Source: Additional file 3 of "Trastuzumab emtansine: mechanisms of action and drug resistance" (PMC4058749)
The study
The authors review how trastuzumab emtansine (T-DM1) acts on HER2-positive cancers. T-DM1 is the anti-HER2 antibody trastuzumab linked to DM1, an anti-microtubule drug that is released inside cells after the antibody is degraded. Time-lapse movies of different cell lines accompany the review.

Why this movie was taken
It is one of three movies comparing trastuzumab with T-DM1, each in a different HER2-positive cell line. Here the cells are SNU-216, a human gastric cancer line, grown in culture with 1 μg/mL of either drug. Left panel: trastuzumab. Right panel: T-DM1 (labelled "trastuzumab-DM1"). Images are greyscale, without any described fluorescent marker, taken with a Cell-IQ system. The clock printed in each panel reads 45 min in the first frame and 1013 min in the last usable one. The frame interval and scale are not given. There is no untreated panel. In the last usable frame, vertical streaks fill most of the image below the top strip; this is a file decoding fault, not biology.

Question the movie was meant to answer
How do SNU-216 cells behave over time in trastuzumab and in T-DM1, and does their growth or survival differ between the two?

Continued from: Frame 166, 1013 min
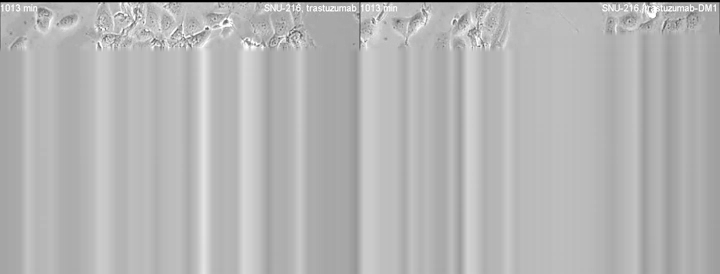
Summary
SNU-216 cells attach to the dish, crawl by actin-driven traction and round up when they divide or lose adhesion. Trastuzumab can dampen HER2 signalling. T-DM1 binds the same receptor but must be internalised and degraded before DM1 can reach tubulin and, as known from other work, block mitosis.

At 45 min both cultures held mostly flattened cells, singly or in small islands. Cells then kept rounding and recovering in both drugs, and some divided. The clearest trastuzumab division ran from a flat single-nucleus cell (265 min) through a sphere (309 to 353 min) to two daughters (441 min). Under T-DM1, a probable division began at 177 min, a spindle cell at the lower edge became two flat nucleated cells between 441 and 617 min, and another flat cell was a sphere at 617 to 661 min, two bodies at 705 min and two spread cells by 749 min. Between about 110 and 925 min (means of early and late images) the area covered by cells grew about 1.45-fold under trastuzumab and 1.65-fold under T-DM1. At 1013 min only the top strip is readable, and cells there are still attached.

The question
The movie answers this partly. SNU-216 cells keep migrating, dividing and filling the dish in both drugs, and I saw no clear difference in growth or survival. T-DM1 did not cause more rounding overall, and the followed T-DM1 divisions spent no more than about 132 min as a smooth sphere, so there was no general mitotic block. Two long-rounded cells were already round at 45 min. The T-DM1 one stayed round for at least 484 min and then spread undivided; the trastuzumab one never spread through 969 min and was repeatedly surrounded by lobes. Neither can be dated to a drug effect.

By the same measure and clock, the companion SKBR-3 movie grew 1.32-fold under trastuzumab but only 1.07-fold under T-DM1, and most of its visible T-DM1 breakup came later than 1013 min. So a growth effect might have shown here, but killing could have been missed. Lack of response fits reports that SNU-216 is insensitive to T-DM1 (half-maximal dose above 10 μg/mL, PMC5930687; resistant also in PMC11788861). Covered area also includes spreading, immigration and some debris. Unequal starting density, one field per drug, no untreated control and images only every 44 min limit the comparison, and absence of a trastuzumab effect cannot be judged.

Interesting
First, lobed, death-like cells often lie between a smooth sphere and two attached cells (T-DM1 485 to 617 and 881 to 969 min; trastuzumab 309 to 441 and 881 to 969 min). They are probably cells blebbing as they leave mitosis rather than apoptotic ones. I am confident of the order, less so that every case is a division. Imaging labelled histone with a caspase-3/7 reporter would separate these fates.

Second, one T-DM1 cell is very large and thin, with a single big nucleus. It is faintly visible from the first frame and survives undivided to 969 min. It could be polyploid or senescent. Since it was already there at 45 min, mitotic slippage caused by DM1 seems unlikely. Confidence is low. DNA content, senescence staining and imaging from before treatment would test this.

Third, cells in both drugs move out on thin tethers and then rejoin or break free (353 to 485 min under trastuzumab). Junctions or retraction fibres may hold cells within islands and limit dispersal. I am confident of the tethers, less so of their nature. E-cadherin and actin imaging, with cadherin blocking or myosin inhibition and an untreated control, would test it.

